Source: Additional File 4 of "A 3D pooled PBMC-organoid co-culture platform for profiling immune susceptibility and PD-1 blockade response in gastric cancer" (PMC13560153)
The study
The authors grow organoids from ascites or pleural fluid of patients with peritoneal metastatic gastric cancer, and co-culture them in Matrigel domes with peripheral blood mononuclear cells (PBMCs) pooled from four healthy donors, to study tumour-immune interactions.

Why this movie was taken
It is the unstimulated condition, in which PBMCs received no CD3/CD28 bead activation; a companion movie uses pre-activated PBMCs. It is a single-panel bright-field view merged with red fluorescence; red is CellTrace Far Red, a dye loaded into the PBMCs. Organoids are unlabelled and seen in bright field only. Imaged on an Operetta CLS system. The Methods give one image every 5 min over 100 min, but the Results mention 72 h; no clock or scale bar is visible in the frames supplied. The organoid line and cell ratio are not stated for this movie, and the main text numbers the additional files differently from the file captions.

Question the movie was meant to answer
How do unstimulated PBMCs behave in Matrigel, and do they interact with the organoids?

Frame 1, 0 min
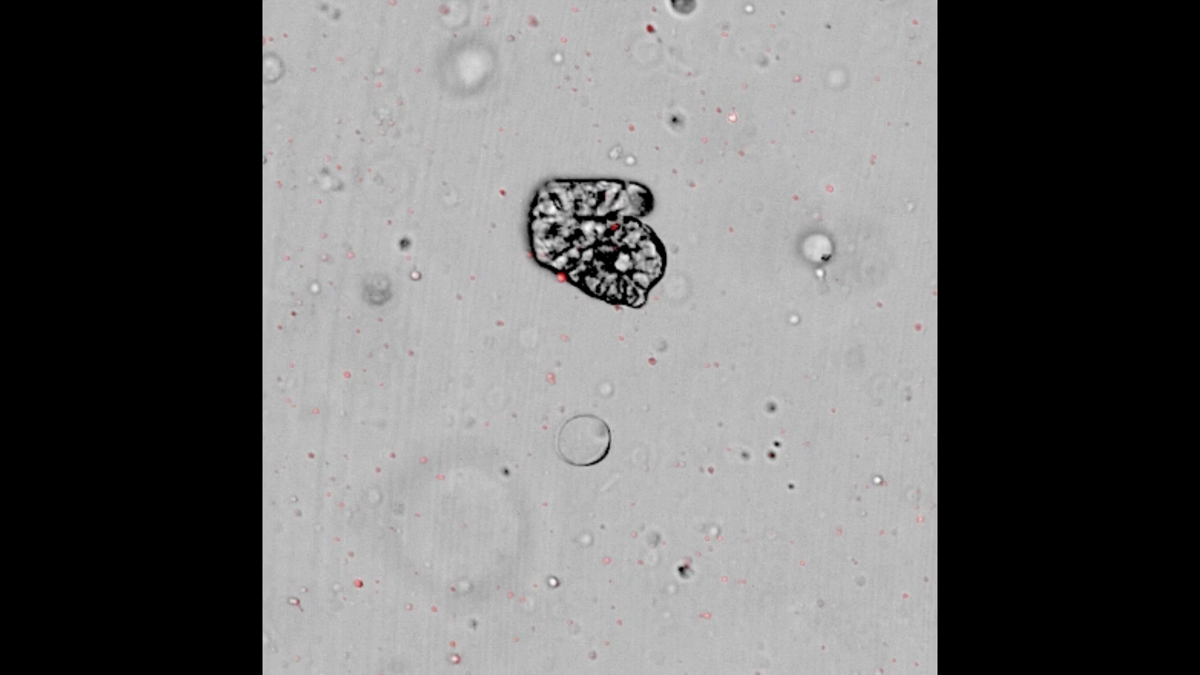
The system is a small tumour-immune neighbourhood in Matrigel, a basement-membrane gel rich in laminin and collagen IV. The patient-derived gastric cancer organoid is a compact, lobed mass with a sharp, smooth outline and a deep cleft between lobes, which suggests cohesive carcinoma cells. The thin-walled sphere nearby could be a small cystic organoid, but bright field cannot rule out a bubble or droplet. CellTrace Far Red, which binds covalently to cell proteins, marks the PBMCs, normally mostly T cells with B cells, NK cells and monocytes. It reports which cells came from blood, not their type or activation.

To attack, a lymphocyte must crawl through the gel, adhere to a tumour cell and form a synapse. Resting T cells are typically small and quiescent, and without CD3/CD28 beads they lack that artificial trigger. The donors are allogeneic, however, so foreign HLA could still activate some T cells, usually over days, while NK cells can act without priming.

At the start, the PBMCs are dispersed, mostly as small single cells, with no dense cuff around the organoid. A few labelled cells lie at its edge or overlap it, but a single projected view cannot separate contact from cells above or below. The organoid border looks intact. The test is whether the PBMCs move, and whether any approach or stay.

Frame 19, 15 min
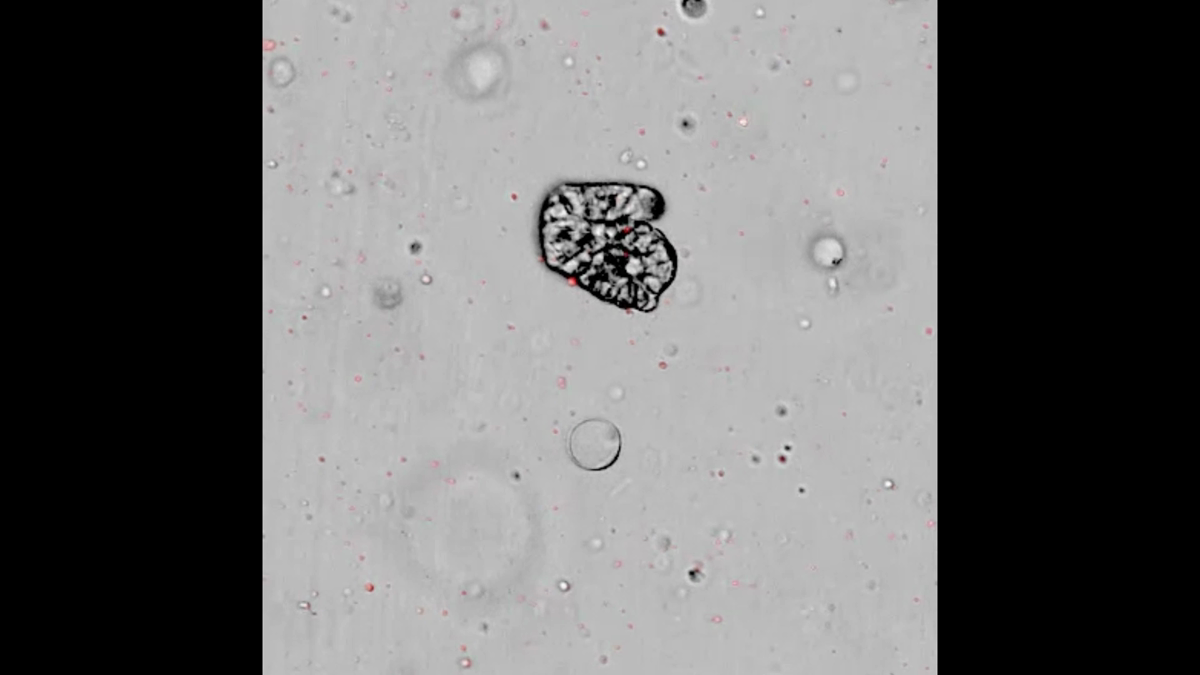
Most PBMCs are staying where they were embedded. The gel, organoid and labelled cells all shift together, which is stage or gel drift, but distances between them hardly change. Nearly all the PBMCs that can be followed move less than about half a cell diameter relative to their neighbours. Activated T cells crawling through permissive 3D matrices often cover several micrometres per minute, so 15 min would be enough to show sustained migration. These PBMCs are probably mostly quiescent, with little actin-driven protrusion and low-affinity integrins. Dense Matrigel may also confine them, and poor viability is not excluded.

One small unlabelled body beside a bright sphere, away from the organoid, is the exception: it lengthens and creeps about one PBMC diameter away from the sphere over the 15 min. Its identity is unclear, but slow extension with forward movement could be an early step of crawling.

The bright PBMC at the organoid's lower border keeps its place, as do those overlapping the interior. This does not demonstrate adhesion, because isolated PBMCs are equally still. The organoid retains its lobes and sharp outline, with no visible recruitment or damage, while the pattern inside its upper lobe already changes subtly.

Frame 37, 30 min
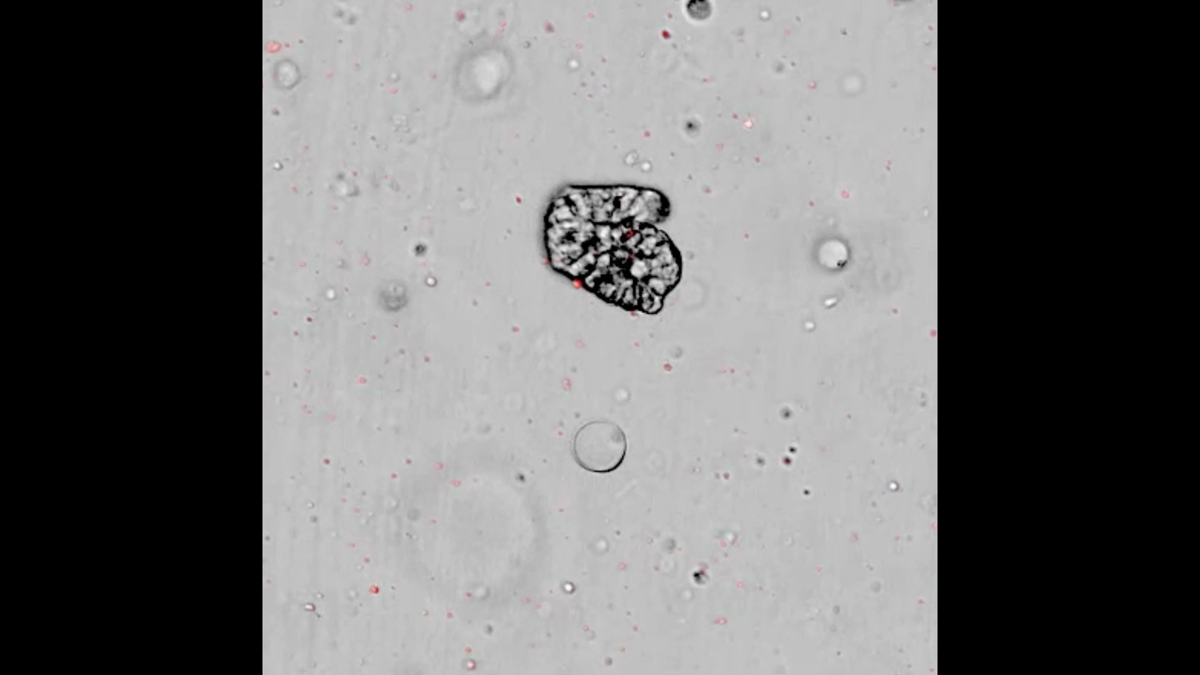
The labelled PBMCs remain parked, but one unlabelled body shows that movement is possible here. Beside the bright sphere away from the organoid, it shifts by nearly three PBMC widths within the first 5 min, turning from upright to an oblique rod. It then edges a little further and draws back by about two thirds of a PBMC width, shortening by 30 min. Extension, a burst and partial retraction would fit amoeboid crawling, in which actomyosin pushes a cell through gaps without needing to digest matrix. It may be a poorly loaded leukocyte or a tumour-derived cell, but passive movement in a soft pocket of gel is also possible. If it is crawling, Matrigel is not a uniform barrier, so quiescence becomes somewhat more likely for the still PBMCs.

The carcinoma tissue is also changing inside a fixed outline. The dark furrow that runs inward from the cleft thins, and the dark body at the cleft's inner end gains a light centre by 30 min. Carcinoma cells there are probably changing thickness or contacts between the lobes. The PBMC just below this point barely moves, the one at the lower border holds its position, no others join them, and the organoid remains intact.

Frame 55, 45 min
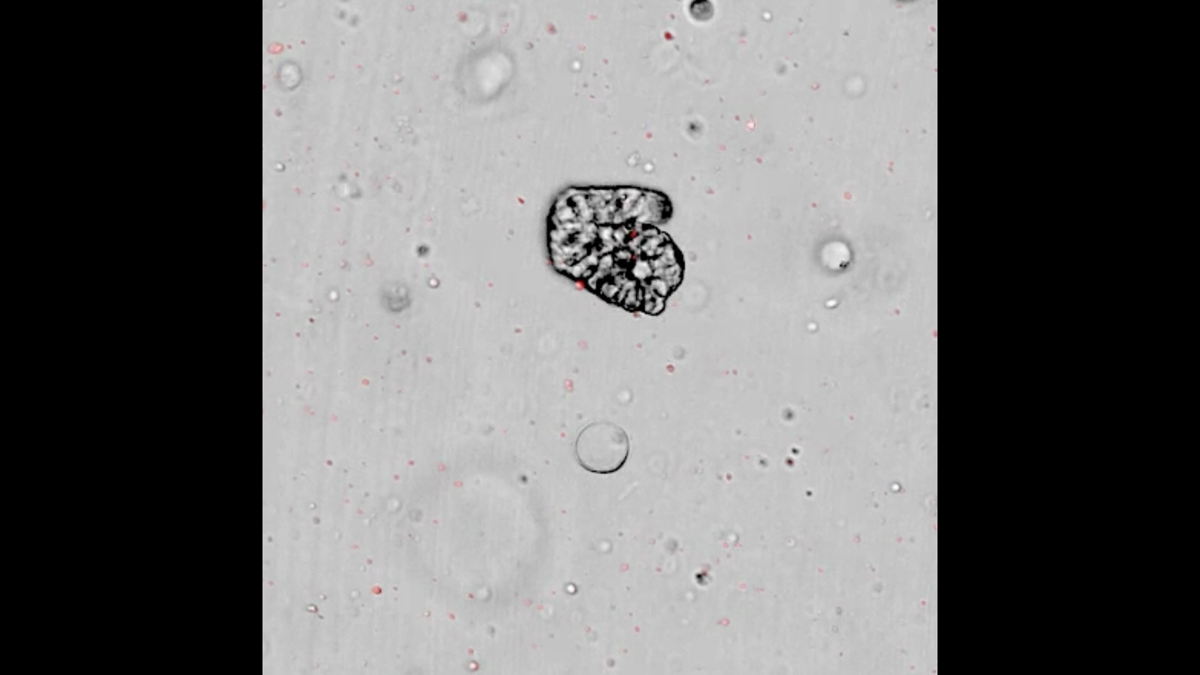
The PBMCs remain stationary: apart from the drift they share with the gel and organoid, the labelled cells I can follow keep their spacing for another 15 min. A brief pause is now a less likely explanation. Quiescence, confinement by Matrigel or poor viability could each hold the cells in place, and CellTrace does not distinguish them because it reports neither activation nor survival.

The unlabelled body near the bright sphere becomes shorter and rounder, and it shuttles. It draws back by about half a PBMC width in the first 5 min, then edges forward again by a little more before 45 min. A cell retracting and re-extending along its own axis would do this, which makes living motility somewhat more likely than a tilting particle, although it makes no net progress.

The PBMC at the organoid's lower border neither leaves nor visibly spreads along it, and no others arrive. The PBMC near the cleft also keeps its place within a small fraction of its diameter. Above it, the dark body at the cleft's inner end keeps its light centre, while the pattern inside the upper lobe continues to lighten. The organoid's lobes and border remain intact, so there is no visible sign of attack.

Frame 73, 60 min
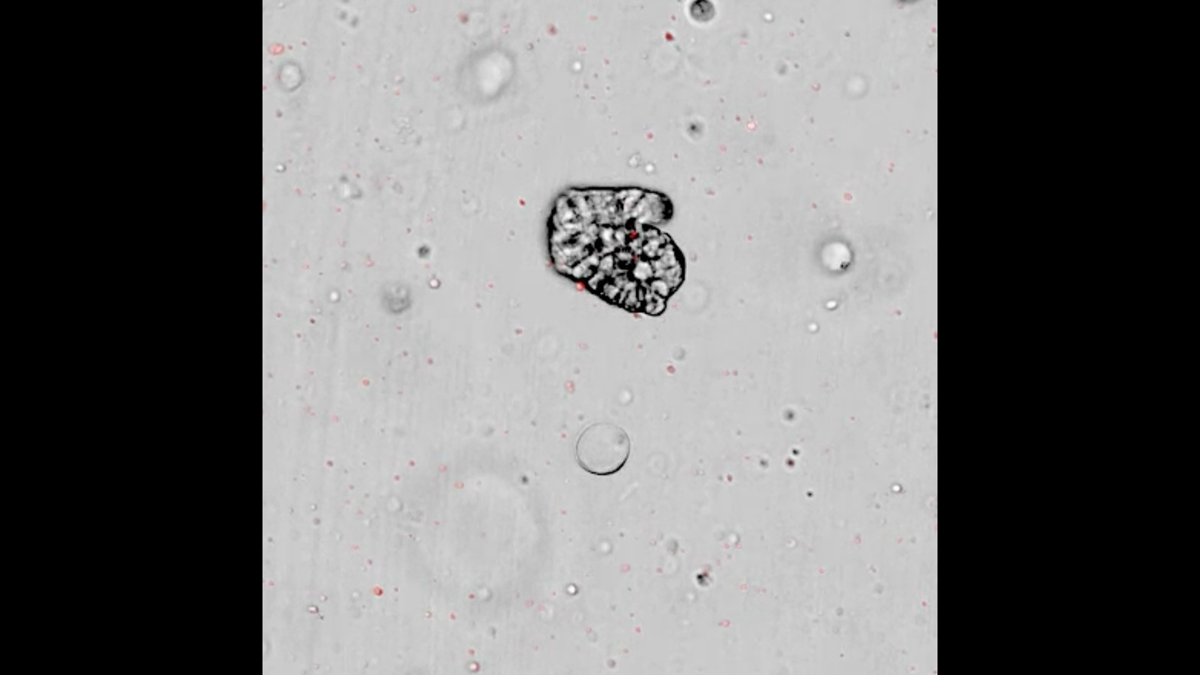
The PBMCs complete a full hour without detectable migration: labelled cells keep their spacing to one another and to the organoid, apart from the slight drift they all share. Even slow, intermittent crawling should by now have carried some cells several diameters, so the population looks arrested, although the cause remains unresolved. The cell at the organoid's lower border stays put. The one overlapping the cleft makes a small excursion toward the cleft's opening, about a third of its diameter, and returns by 60 min, which could be passive.

The unlabelled body near the bright sphere now holds both its position and its compact shape, so its earlier burst and shuttling have not become migration.

The organoid's interior changes most. Its light and dark mosaic keeps rearranging gradually, most in the upper lobe, while its outline stays fixed. At the cleft's inner end the dark body loses its light centre and becomes a compact dark spot beside the PBMC, as the furrow next to it keeps fading. Living carcinoma cells probably shift or change shape slightly within a cohesive epithelium. Nearby objects keep their focus and the lower lobe changes much less, so a focus change is unlikely to explain it. With no shedding or breach of the border, this does not suggest immune damage.

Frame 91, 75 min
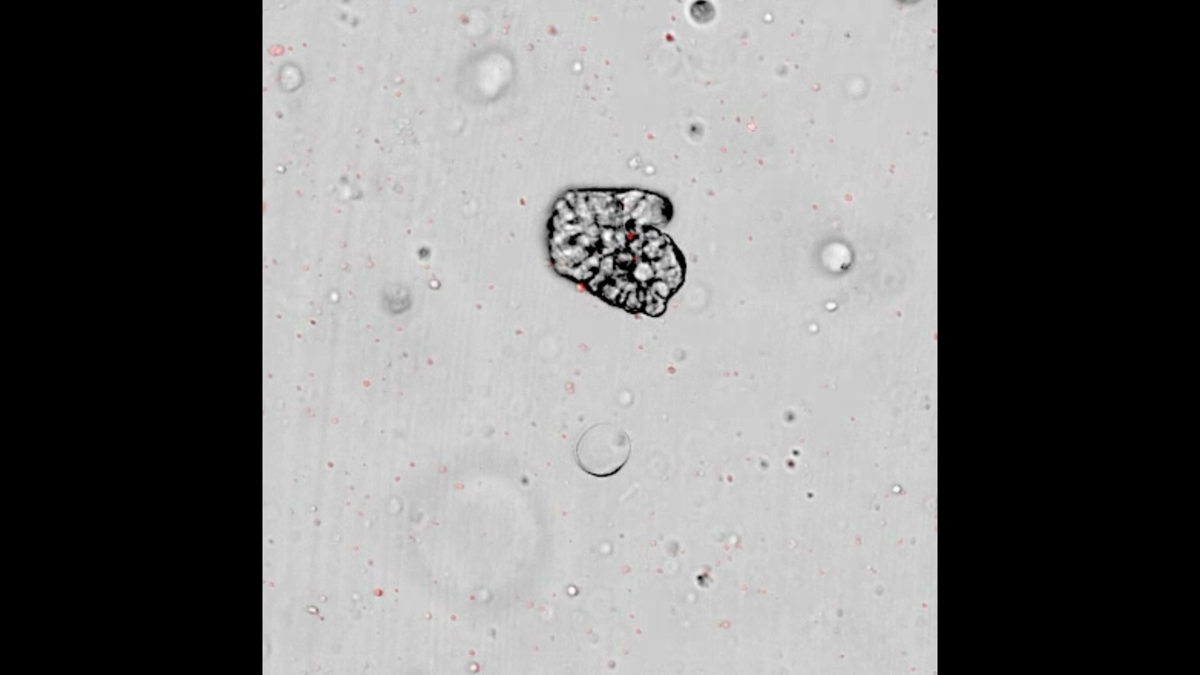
The labelled PBMCs stay parked through 75 min, with one small exception at the organoid. The PBMC overlapping the cleft shifts by about a third of its own diameter, mostly in the first 5 to 10 min, and then stops. The smaller labelled body just below it and the PBMC at the lower border keep their places, so shared drift does not explain the shift. It may be weak crawling, but the organoid could equally be carrying it, because the light and dark mosaic around it keeps rearranging, most clearly in the upper lobe. Carcinoma cells that stay joined while adjusting shape and contacts could passively push a cell lying against them. Neither possibility demonstrates an immune synapse.

The continuing rearrangement suggests that the tumour tissue is active, probably through actomyosin tension and cell-cell junction remodelling. The organoid's outline and lobes hold, with no shedding, and no further PBMCs arrive.

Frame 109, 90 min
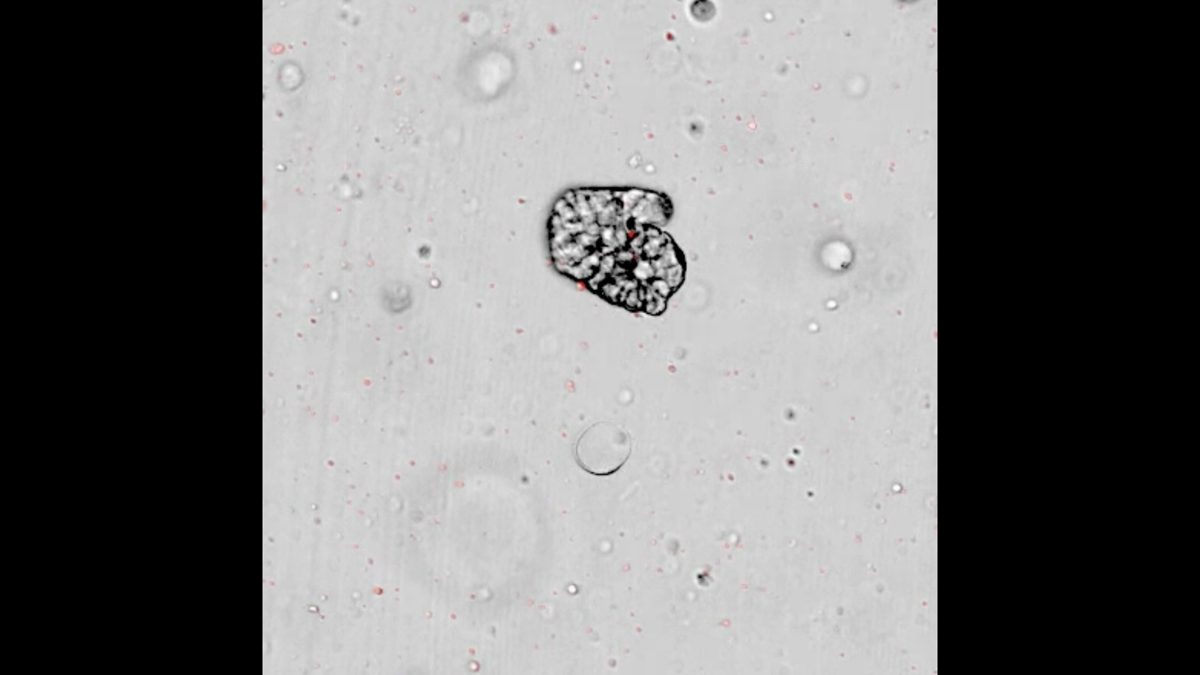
The PBMCs remain parked through 90 min, and even the cell overlapping the cleft has stopped moving relative to the organoid. Its small shift in the previous interval was therefore a brief displacement, with no sustained crawling after it. The smaller labelled body below it and the PBMC at the lower border also keep their places, and no others arrive. Ninety minutes of stable proximity is compatible with adhesion, but equally with cells simply held by gel.

The carcinoma tissue is still the more dynamic partner. The dark furrow that once ran inward from the cleft is now largely gone, losing about half of what was left in this interval, so the spot at the cleft's inner end stands out as an isolated dark body. The cells either side of the furrow may have pressed together or levelled out, so that their boundary bends light less. At the free tip of the upper lobe, the dark cap breaks into a lighter, mottled pattern, mainly in the last 5 to 10 min, while the outline barely changes. The cap was also mottled at 45 and 65 min and filled in between, so this looks like a recurring fluctuation, perhaps in cell thickness or packing. The border remains continuous and no cells are shed, so these changes are not evidence of killing.

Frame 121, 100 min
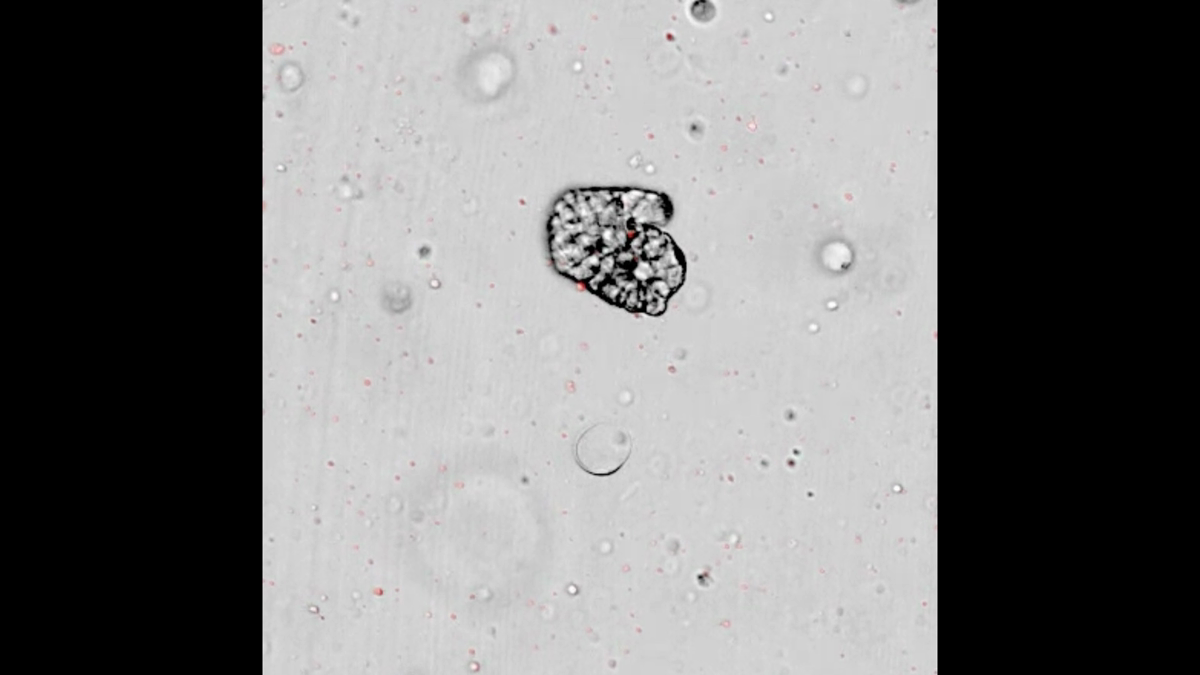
The PBMCs end the movie as they began, parked in the gel. The last image repeats the one before it, so the record effectively stops at about 95 min. Labelled cells keep their spacing, and those at the organoid's lower border and cleft neither move along it nor gain company. The unstimulated PBMCs therefore show no sustained migration or recruitment. Resting quiescence is a plausible reason, but confinement and poor viability remain open. In the pre-activated companion, by contrast, irregular cells crawl through the Matrigel, and labelled signal over the organoid rearranges from one image to the next. Matrigel of this kind is therefore not by itself a bar to movement, although that is another dome with another organoid. Stable proximity at the border does not establish a synapse.

In the carcinoma tissue, the dark cap at the upper lobe's tip largely re-forms within about 5 min, so its latest break-up was again reversible and not a lasting reorganisation. Cells may briefly change thickness or packing. The interior mosaic still changes subtly, while the lobes and continuous border persist. No visible killing occurs, but slower allogeneic responses or death without shape change would be missed.

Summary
Immune attack on a tumour organoid requires blood cells to crawl through matrix, adhere to carcinoma cells and form a synapse. In this movie the first step hardly happens. From 0 to about 95 min (nominal times; the final image repeats the one before), the CellTrace-labelled PBMCs that can be followed keep their spacing to one another and to the organoid. The larger early displacement is drift shared by the whole field. PBMCs at the organoid's lower border and over its cleft remain there, and no others visibly join them. One cleft-associated PBMC makes a small excursion and returns between 45 and 60 min, then shifts inward by a fraction of its diameter by 70 min and stops.

The carcinoma tissue is more dynamic. Its outline and lobes persist while its interior rearranges at a steady pace throughout, most strongly in the upper lobe. A dark furrow running inward from the cleft gradually fades, leaving an isolated dark spot at the cleft's end. The upper lobe's dark cap repeatedly becomes mottled and fills in again. Joined carcinoma cells are probably changing shape or packing. An unlabelled body creeps, makes one abrupt move between 15 and 20 min, shuttles briefly and settles. No shedding or breach of the border is visible.

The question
The movie answers the question partly. On behaviour it is fairly clear: after allowing for shared drift, unstimulated PBMCs show no sustained migration or recruitment. The pre-activated companion, imaged at the same number of time points, is full of crawling cells, so such movement would have been seen here. This favours resting quiescence over an impassable gel, but local confinement and poor viability are not excluded, and the two movies differ in organoid and possibly in magnification.

Interaction is unresolved. PBMCs remain next to or over the organoid throughout, but many isolated cells are equally still, and a projected view cannot establish contact. The cleft cell's small movements could be passive. No visible killing occurs, but this is one organoid without a death reporter. If the true duration is not 100 min, speed estimates change, and later responses remain untested.

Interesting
First, the organoid's interior rearranges within a stable outline from the start, with the furrow behind the cleft losing most of its darkness. Objects in the gel keep their focus and the lower lobe changes less, so focus is an unlikely cause. It could be cell movement or shape change within a cohesive epithelium. I am confident of the change, less of its cause. Z-stacks with membrane and nuclear labels, with and without myosin inhibition and PBMCs, would test it.

Second, a compact dark spot stands at the cleft's inner end from 60 min, beside the PBMC that shifts. It develops from a dark body already present at 0 min, which shows a light centre from 30 to 45 min. It could be a fold, a dying carcinoma cell or a contact site; its early presence favours a fold of the furrow. Confidence is low. Confocal imaging with a caspase reporter, a membrane label and synapse markers would separate these.

Third, the unlabelled body beside the bright sphere lengthens and creeps for 15 min, moves nearly three PBMC widths by 20 min, shuttles until 45 min and then stays compact. It could be a poorly loaded leukocyte, a tumour-derived cell or a passive particle; many crawling cells in the companion also carry little visible dye. I am confident of the movement, not of its identity. CD45 and EpCAM staining, a viability dye and faster 3D imaging would help.

